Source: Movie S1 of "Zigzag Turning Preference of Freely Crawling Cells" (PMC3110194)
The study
The authors film isolated microglia, the immune cells of the brain, crawling in culture with no externally imposed gradient, and analyse their paths. They use primary microglia from newborn rat cerebral cortex and a mouse microglia cell line, and compare them with a mathematical model cell.

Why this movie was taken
It shows one untreated primary rat microglia cell on a cover-slip at low density, as an example of the path analysis. Single grey-scale panel; no fluorescent marker is mentioned and the exact contrast method is not stated. The paper describes these cells as having a fan-shaped body with a broad ruffling front and a long tail-like structure. The overlays are computed, not stains: green line, smoothed path of the cell-body centroid; red dots, turning points (local extrema of path curvature). The last frame, dimmed, shows the path in red. Images were acquired every 15 s with a 20x objective. A clock in minutes starts at 0.00; total duration is not stated. Scale bar 50 µm.

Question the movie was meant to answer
How do the position, direction of movement and shape of a single microglia cell change over time without an external cue?

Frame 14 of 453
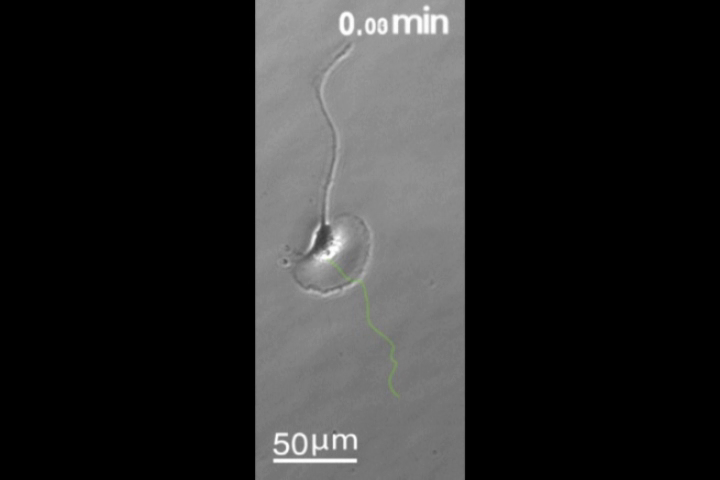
A microglial cell crawls by coupling protrusion at its front to adhesion and retraction behind. In crawling cells generally, branched actin assembly pushes out a thin lamellipodium, adhesions pass traction to the substrate, and myosin II contraction helps bring the body and rear forward. Microglia, the brain's resident immune cells, use such motility to reach injury or debris, usually steered by chemical cues such as ATP. Here no gradient is imposed and no neighbour is visible, so any turning should arise largely from the cell's own machinery, although local unevenness in the substrate could contribute. The experiment asks whether direction, position and shape then vary randomly or with some internal order.

At time zero the cell is already strongly polarised. It spreads a fan-shaped lamella about 50 µm across, with an irregular rim that suggests ruffling, while the thick cell body, probably holding the nucleus, sits at the rear of the fan. From there a thin, gently bent tail trails for roughly 110 µm, opposite the broad front. This front–rear axis predicts travel away from the tail, but a single frame cannot show movement. The computed centroid path is drawn ahead of the cell, beyond the lamella, and its bends indicate that the coming route will wind from side to side.

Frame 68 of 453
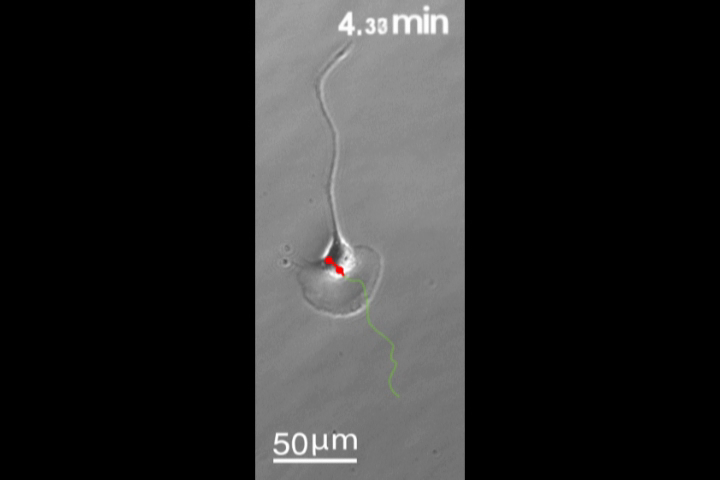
The microglial cell is now crawling away from its tail, as its polarity predicted, and it does so by rebalancing the two sides of its fan. The front has advanced about 14 µm, and the body has followed by roughly 13 µm, near 3 µm/min, so protrusion and body transport are closely coupled. The two flanks behave differently. The lamella beside the tail base thins and withdraws by about 2.6 min while the far front keeps extending, then a fresh lobe spreads on that same flank by 4.33 min. Such local switching probably reflects shifts in actin assembly, adhesion and contraction, and could steer the cell by changing which side pulls harder. Beyond the dot at the path's start, only one turning point is marked, and the path hardly bends there, so this switch has not yet become a real change of heading.

The tail's far tip has not moved, so the tail lengthens by about 10 µm and straightens slightly near the body. It is probably still adherent and being drawn out under tension, with rear release lagging.

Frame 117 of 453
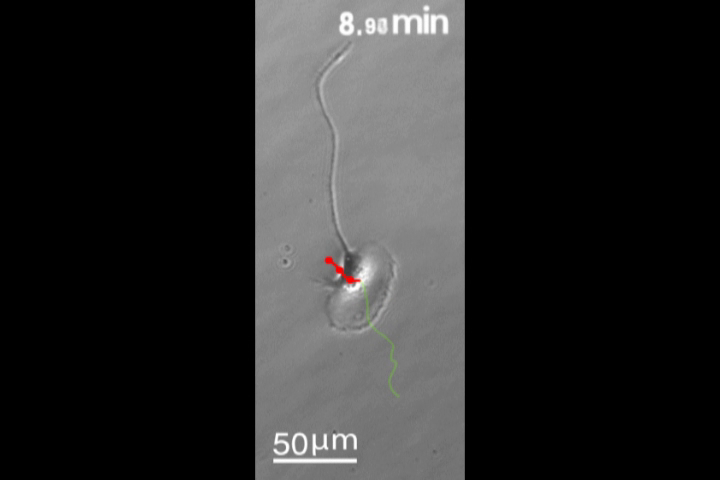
The microglial cell is turning by withdrawing one flank of its fan while the opposite flank takes over as the front. Over 4.6 min the flank away from the lobe beside the tail base pulls in by roughly 17 µm, mostly by about 7.3 min, leaving thin strands that are probably retraction fibres still adhering to the glass. The opposite side advances about 9 µm and its rim becomes more ruffled. By about 8 min the margin is slightly indented between two lobes, then fills out again. Actin assembly and adhesion probably favour the advancing side while contraction detaches the other, so traction becomes lopsided.

The centroid swings sideways toward the advancing flank by roughly 30°, and a second turning point is marked near 8 min. It travels about 10 µm at roughly 2.3 µm/min, slower than before, so reorienting may cost forward progress. The tail's tip remains anchored while its base follows the body sideways, bending and lengthening the tail, so anchorage does not lock the cell's heading.

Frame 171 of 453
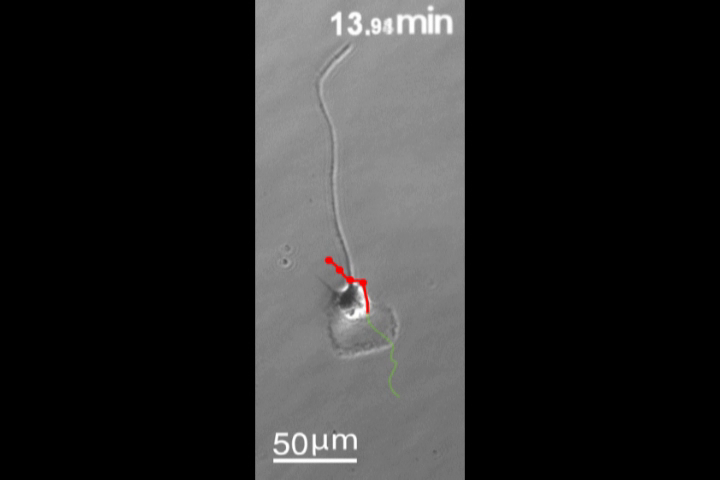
The microglial cell has reversed the previous turn: the flank that had taken the lead now lets go, and the front refocuses directly opposite the tail. The lamella beside the tail base thins from about 9.7 min and withdraws by roughly 35 µm along the cell's axis, leaving short spikes, probably retraction fibres, near 11.4–12.2 min. Meanwhile the far margin advances steadily by about 15 µm. The thick body barely moves at first, then slides forward about 20 µm, mostly after 10.5 min. Contraction probably broke adhesions on the withdrawing flank, freeing the body to follow the front.

The path makes its third turn near 10 min, the sharpest so far, before the thick body has moved far. The tracked centroid therefore probably registers the loss of lamella on one flank as well as transport of the body. Its speed rises to about 4 µm/min through this turn, so reorienting does not always slow it. Leadership alternates between flanks without an imposed gradient, but three turns cannot establish a rhythm. By 13.9 min, the same flank spreads slightly again, farther forward. The tail's tip still holds, and the tail lengthens by about 15 µm.

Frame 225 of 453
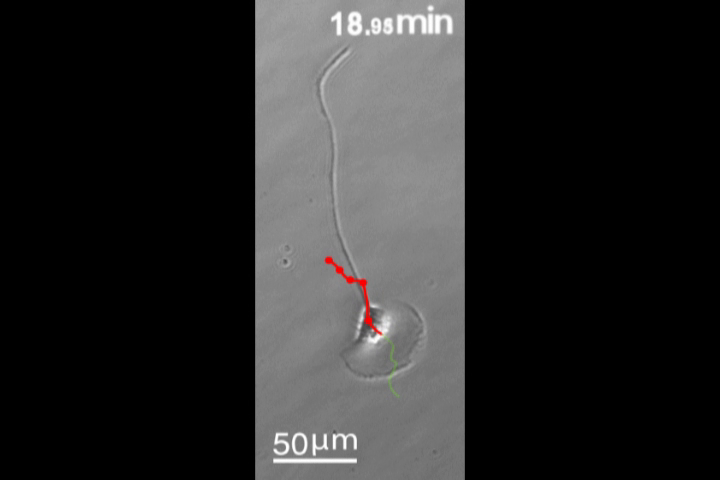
The microglial cell turns back toward the flank that had let go earlier, and its lamella reorients before its body does. That flank spreads outward and rearward into a broad rounded lobe by about 16.5 min, its margin gaining roughly 15 µm over the interval, while the front opposite the tail advances about 13 µm. The thick body first follows the old axis, then swings sideways mostly after 17 min. Renewed actin assembly and adhesion on the new leading side probably shift traction first, with contraction then bringing the body into line. The spike on the opposite side of the body disappears, leaving a smoother, taut-looking margin, consistent with adhesions releasing there.

A fourth turning point falls near 16 min, after the lamella begins to spread but before the thick body swings, as expected if the centroid reflects both. Its speed eases from nearly 4 to about 2.7 µm/min by 17 min and recovers by 19 min. The previous, sharper turn brought no such slowdown, so turning does not consistently cost speed. Leadership has returned to a flank used before, but turns remain unevenly spaced. The tail lengthens by roughly 15 µm and straightens near its base; its tip slips by only a few micrometres at most.

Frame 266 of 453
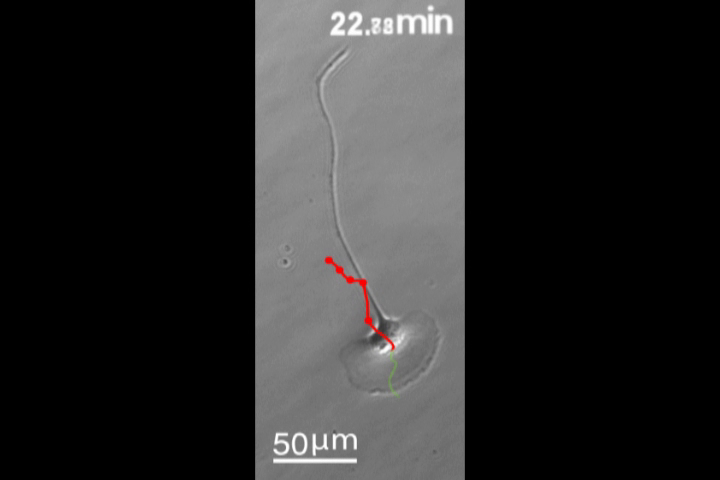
The microglial cell holds the course set by its last turn while its lamella evens out, so both flanks now pull from a broad, nearly symmetrical fan. The flank that led the turn advances about 10 µm and so does the front, while the opposite flank rounds from a pointed corner into a second lobe by about 21.5 min. The fan widens from roughly 50 to 60 µm. Actin assembly and adhesion are probably spread more evenly around the rim, balancing the sideways forces.

The thick body leaves its old taut edge and settles across the fan's rear, and the tail joins it through a tapered neck, suggesting that the body is being pulled forward against the anchored tail. That tail lengthens by about 13 µm with its tip nearly fixed.

The centroid moves about 11 µm, near 3 µm/min. It eases from nearly 4 to a little under 3 µm/min by 22 min, and its path then bends back toward the newly spread flank. This mild dip precedes the bend, so it may reflect the fan's reshaping rather than a cost of turning itself. No fifth turning point is marked yet.

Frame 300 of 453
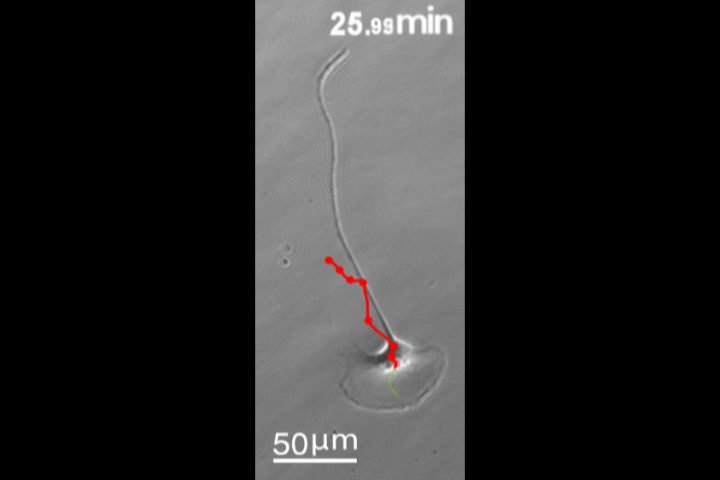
The microglial cell drives straight away from its tail with both flanks of the lamella held in near balance, making only small sideways corrections. The front advances about 10 µm while the rear margins of both flanks draw forward. The flank that led the fourth turn withdraws its rear edge by roughly 20 µm. The other opens a concave notch beside the body, with short spikes there that are probably retraction fibres. The fan becomes a crescent about 63 µm wide, probably because actin assembly continues along its rim while contraction and adhesion release clear its rear.

The centroid keeps pace, moving about 11 µm at roughly 3.5 µm/min. A fifth turning point is now marked from the bend just before 23 min, a sixth follows by 25 min, and a seventh is just appearing at 26 min. These turns lie much closer together than the previous pair, and the last two shift the path only a few micrometres sideways, so they may reflect minor imbalances between flanks rather than a change of leader. The tail, still anchored near its far end, lengthens by about 12 µm as its base follows the body.

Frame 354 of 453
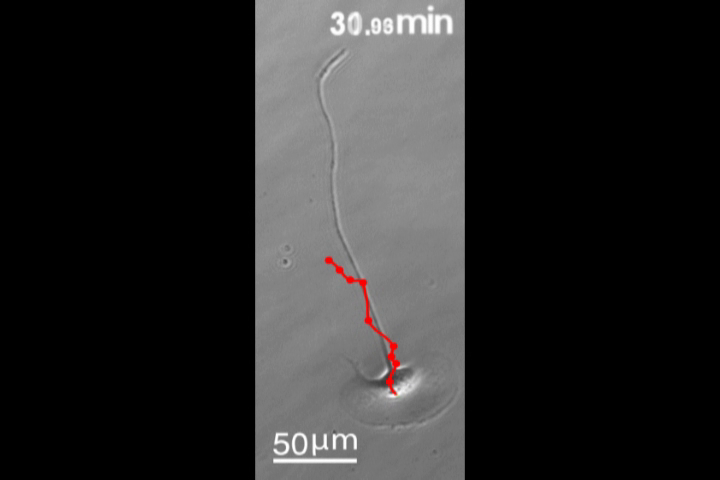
The microglial cell steers twice more by small amounts, as its lamella spreads toward one flank and its body catches up with the front. The flank that led the fourth turn extends its outer margin about 7 µm, mostly before 29.4 min, and its taut edge beside the body gives way to a rounded lobe. The opposite outer margin barely moves, while the notch beside the body deepens and keeps a thin strand, probably a retraction fibre. Protrusion is therefore lopsided again, and the traction it generates probably draws the cell to that side: after a seventh turning point completed just after 26 min, the centroid drifts toward the notched flank, slows, then bends toward the spreading one at an eighth near 28.5–29 min.

The front advances only about 10 µm while the body moves roughly 17 µm, leaving the fan wider, about 70 µm, and shallower. Contraction probably pulls the body forward faster than actin assembly extends the front. The tail lengthens by about 16 µm. Its tip appears to draw in about 5 µm near 29 min and reach out again by 31 min, while the bend behind it stays in place, so the bend region, rather than the very tip, probably holds the tail, although a focus change at the tip could contribute.

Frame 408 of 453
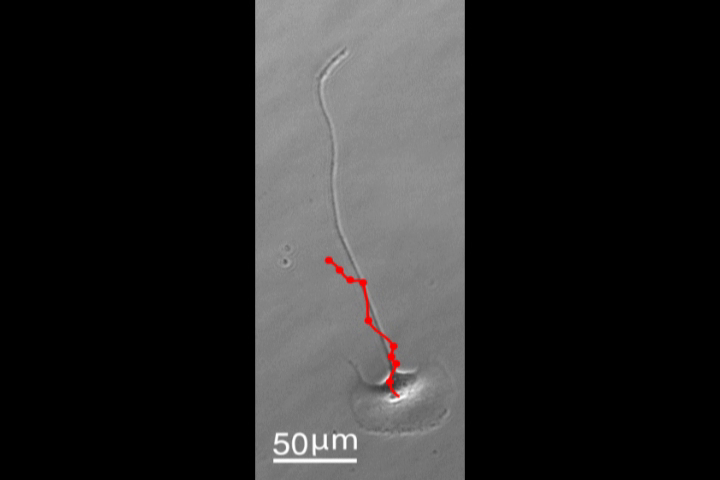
The microglial cell narrows its lamella by letting both flanks draw in while the front creeps on, so its sideways spread from the last turn is partly undone. Most of this happens by 31.9 min: the front advances roughly 4–5 µm overall, the flank beside the notch withdraws about 6 µm, the other somewhat less, and the fan shrinks from about 70 to 60 µm wide. Its front margin flattens and becomes beaded, probably where ruffles fold up or adhesions hold the rim unevenly. The body's rear edge on the spreading side becomes a taut concave arc, so both sides of the tail base now look under tension, consistent with contraction clearing the rear.

The centroid shifts only about 2 µm toward the recently spreading flank, and no ninth turning point is marked. The far end of the tail still holds.

The cell's image stops updating near 32.1 min, although the clock runs on to about 33 min before it disappears. The later stillness is therefore the end of the recording, not a pause by the cell.

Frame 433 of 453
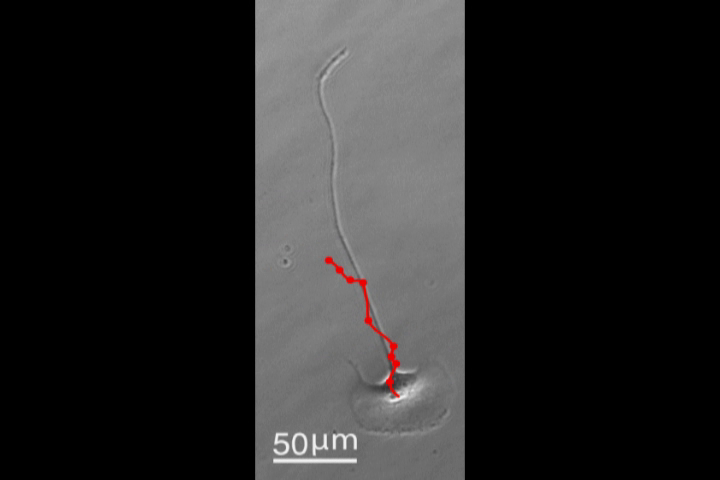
The microglial cell shows no further change because this is still its last recorded image, held and starting to dim, so no biological time passes here. The finished path can now answer the movie's question. With no imposed gradient, the centroid covered roughly 100 µm in about 32 min, near 3 µm/min, and ended about 90 µm from its start. The cell therefore kept its front–rear polarity while steering from side to side.

Eight turns follow the dot at the path's start, and they alternate in direction. That fits leadership passing between flanks, probably through competition for actin assembly and adhesion. In other work, amoebae without external cues also alternate left and right turns as they extend successive pseudopods (PMC3310873). However, curvature extrema tend to alternate on any winding path, and the turns are unevenly spaced, so one cell cannot prove an internal rhythm.

The tail has nearly doubled, to roughly 200 µm, while its tip has slipped by only about 5 µm. Rear release was evidently not needed for this advance, and the long tail probably helps stabilise the axis.

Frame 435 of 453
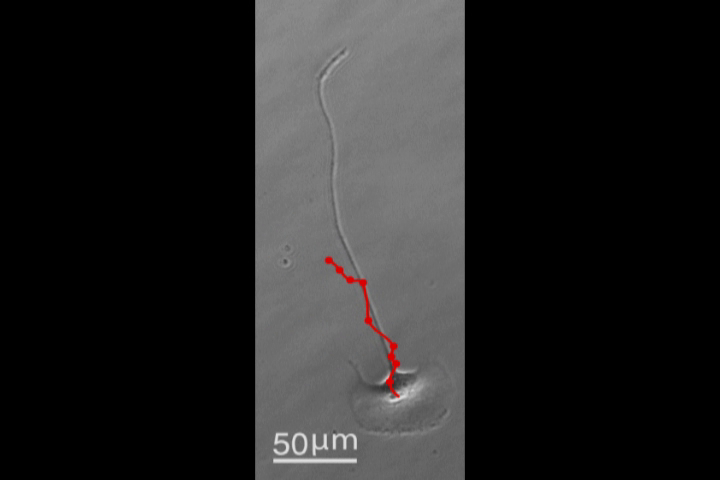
The microglial cell does not change here: its final image is still being held as it dims, so the fixed lamella, body and tail say nothing about a pause in crawling.

The finished path does add one point about the tail. The near part of the tail runs almost straight to the body and cuts across the path's bends, lying roughly 14 µm to the side of where the centroid began. The tail is therefore not a trace laid down along the cell's route. Its near part was probably held loosely enough to be swept sideways under tension as the body turned, while adhesion held the far end, where a sharp bend remains. Such a tether could resist abrupt changes of heading yet still allow the side-to-side steering seen earlier, but this movie does not test that by releasing the tail.

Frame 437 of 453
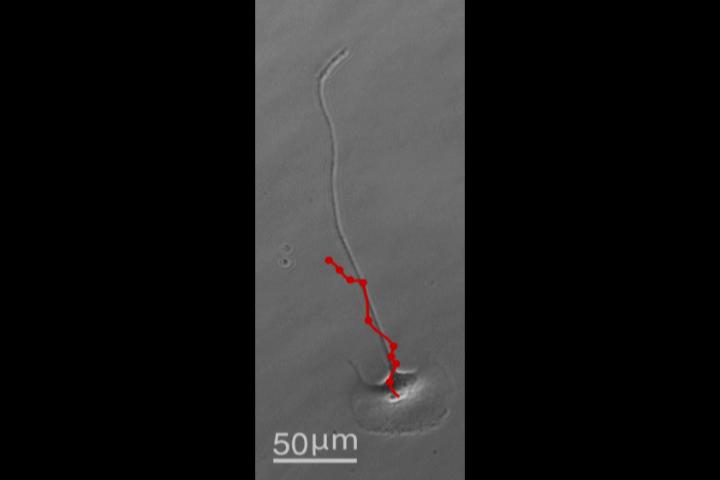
The microglial cell does nothing new in this interval. Its last recorded image is still being held as it fades, and the lamella, body and tail stay exactly where they were, so no crawling time passes.

The completed path does show how long the cell kept each course. Between neighbouring turning points the centroid travelled as little as about 5 µm and as much as about 23 µm, with the two longest runs in the middle of the track and the tightest cluster of turns just after them. One side of the lamella could therefore probably hold its advantage in protrusion and adhesion for quite different times before the balance shifted. Such uneven runs could come from a noisy internal rhythm or from random switching. Telling these apart needs longer tracks and more cells than this single example.

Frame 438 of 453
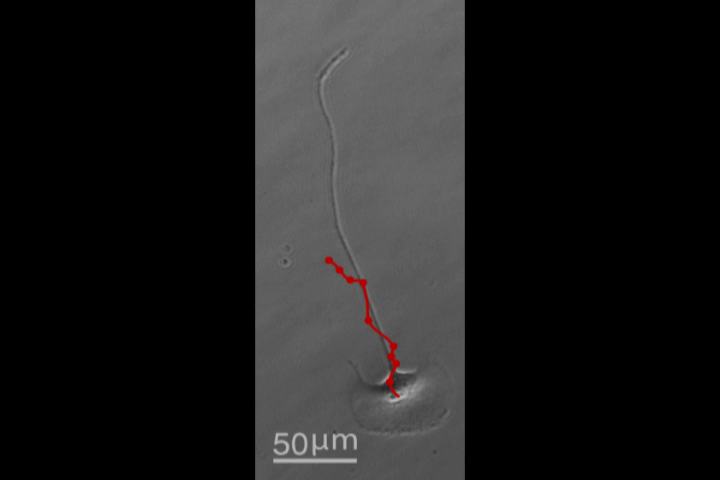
The microglial cell does not move or change shape in this interval. Its last recorded image is only fading further, so the still lamella, taut rear edges and anchored tail say nothing about whether crawling went on.

The held image does clarify which part of the cell the track follows. The path ends at the forward side of the thick body, about 20 µm behind the front margin and between the body's centre and the centre of the fan. The tracked centroid therefore probably reflects the lamella as well as the body. That explains why it turned near 10 min, when one flank let go but the thick body had hardly moved, and near 16 min, before the body swung. Turning points can thus mark reshaping of the fan, with transport of the body following, and should not be read as the moments when the body itself was redirected.

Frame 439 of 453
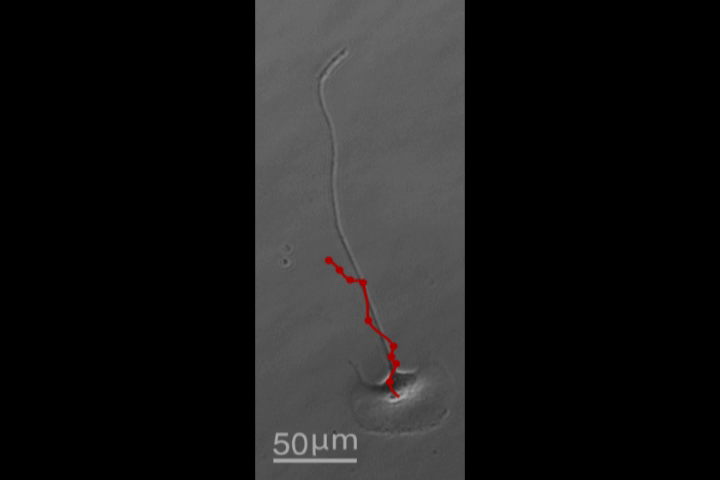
The microglial cell shows no new behaviour here. Its final recorded image is simply fading further, so the unchanged lamella, taut rear edges and tail give no evidence of a pause in crawling.

The held path does show that the cell's last course is incomplete. Beyond the final turning point, the centroid travels about 10 µm, curving toward the flank without the notch, and stops where the recording ends rather than at another turn. That flank had recently spread, so its protrusion and adhesion probably still gave it a modest traction advantage over the notched side. How long the cell would have kept that bias is unknown, and this last run cannot be counted as a full interval between turns when judging whether steering is rhythmic.

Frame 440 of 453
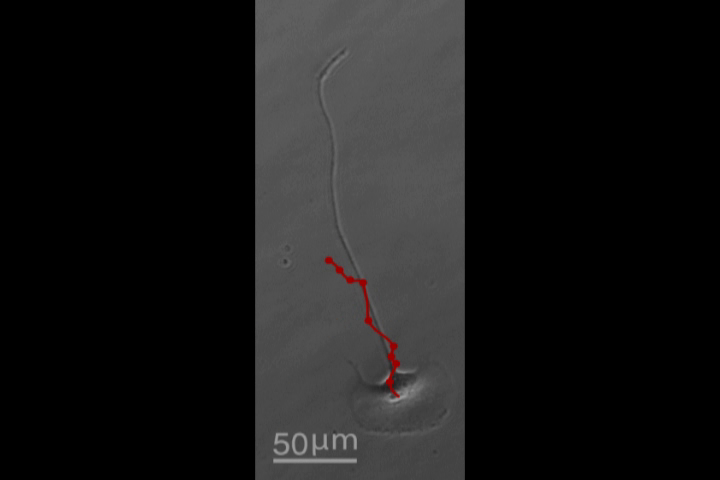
The microglial cell does nothing new here. Its last recorded image is still fading, with the lamella, rear edges and tail in place, so no crawling time passes.

The held path does suggest that the cell steered on two scales. Up to the third turning point, near 10 min, the centroid travelled obliquely, roughly 55–60° from the long axis of the field. From there to the end its overall course lay only about 15–20° from that axis, nearly parallel to the near part of the tail, with the later side-to-side turns superimposed. Front–rear polarity may therefore have settled onto a steadier axis while the flanks of the lamella continued to trade small advantages in protrusion and adhesion. The anchored tail could have helped hold that axis, but a tail drawn out behind the body would line up with its course anyway, so the alignment does not show which guided which.

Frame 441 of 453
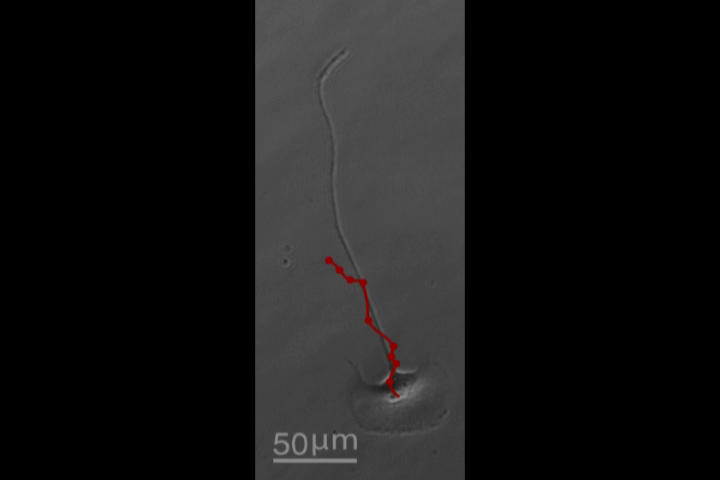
The microglial cell does nothing new here. Its last recorded image is only fading further, with the lamella, taut rear edges and tail unchanged, so no crawling time passes.

The held path does suggest how the cell could turn sharply yet still travel far. From the second turning point on, most turns swing the centroid's heading by roughly 30–75°, the sixth by perhaps only 20–30°, and each is in the opposite sense to the one before, so the deviations largely cancel and net displacement stays close to path length. Turns in random senses could instead have built up into a loop. One flank of the lamella may gain an advantage in protrusion and adhesion, then lose it before the cell veers far. The tethered tail could contribute by pulling the body back toward the axis. Smoothing and curvature-based marking also favour alternation, so this remains a guess.

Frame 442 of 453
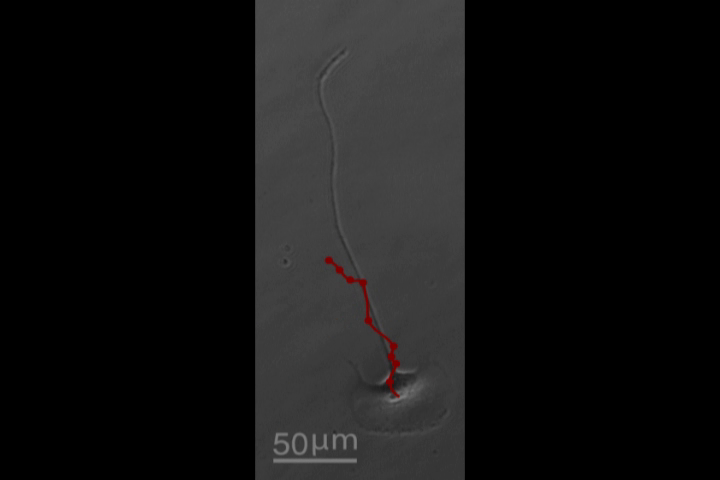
The microglial cell does nothing new here. Its last recorded image is only fading further, with the lamella, rear edges and tail unchanged, so no crawling time passes.

The held image does raise the question of how the cell supplied its growing tail. The tail gained roughly 90 µm, close to the body's net displacement, as expected if its far end stayed nearly fixed while its base moved with the body. Yet most of it remains a continuous, fairly even strand with no break; only the outermost part looks speckled and thicker. The cell therefore probably fed membrane and cytoskeleton into the tail from the body, rather than only stretching what was already there. In other cells, microtubules often support long trailing processes, but nothing here marks them. Some thinning would also be hard to detect at this resolution, so the balance between new material and stretch remains open.

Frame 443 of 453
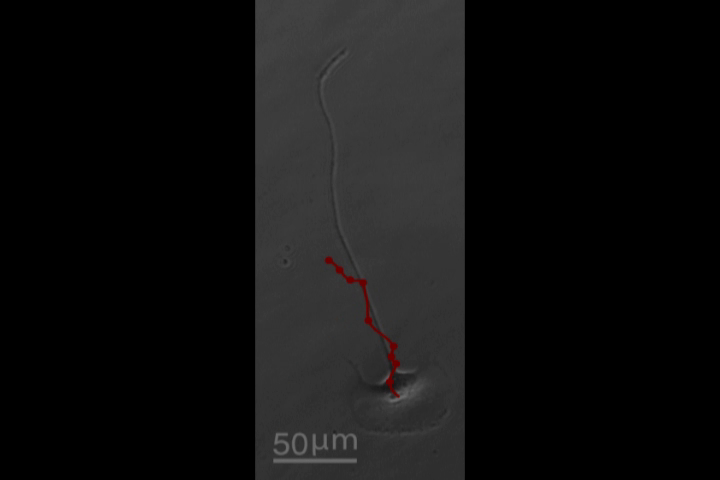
The microglial cell does nothing new here. Its last recorded image is only fading further, with the lamella, tail and both rear edges unchanged, so no crawling time passes.

The held image does hint at how contraction is balanced by adhesion at the rear. Both edges beside the tail base curve inward, deeply on the notched side and more shallowly on the other. In other adherent cells, edges between anchored points take such arcs when contraction pulls the membrane and cortex inward while tension along the edge resists. Here the tail base and the outer flanks probably serve as the holding points. The different depths could reflect unequal anchor spacing or unequal contraction. With no marker for adhesions or myosin, this image cannot tell them apart, and it cannot show whether the asymmetry would have led to another turn.

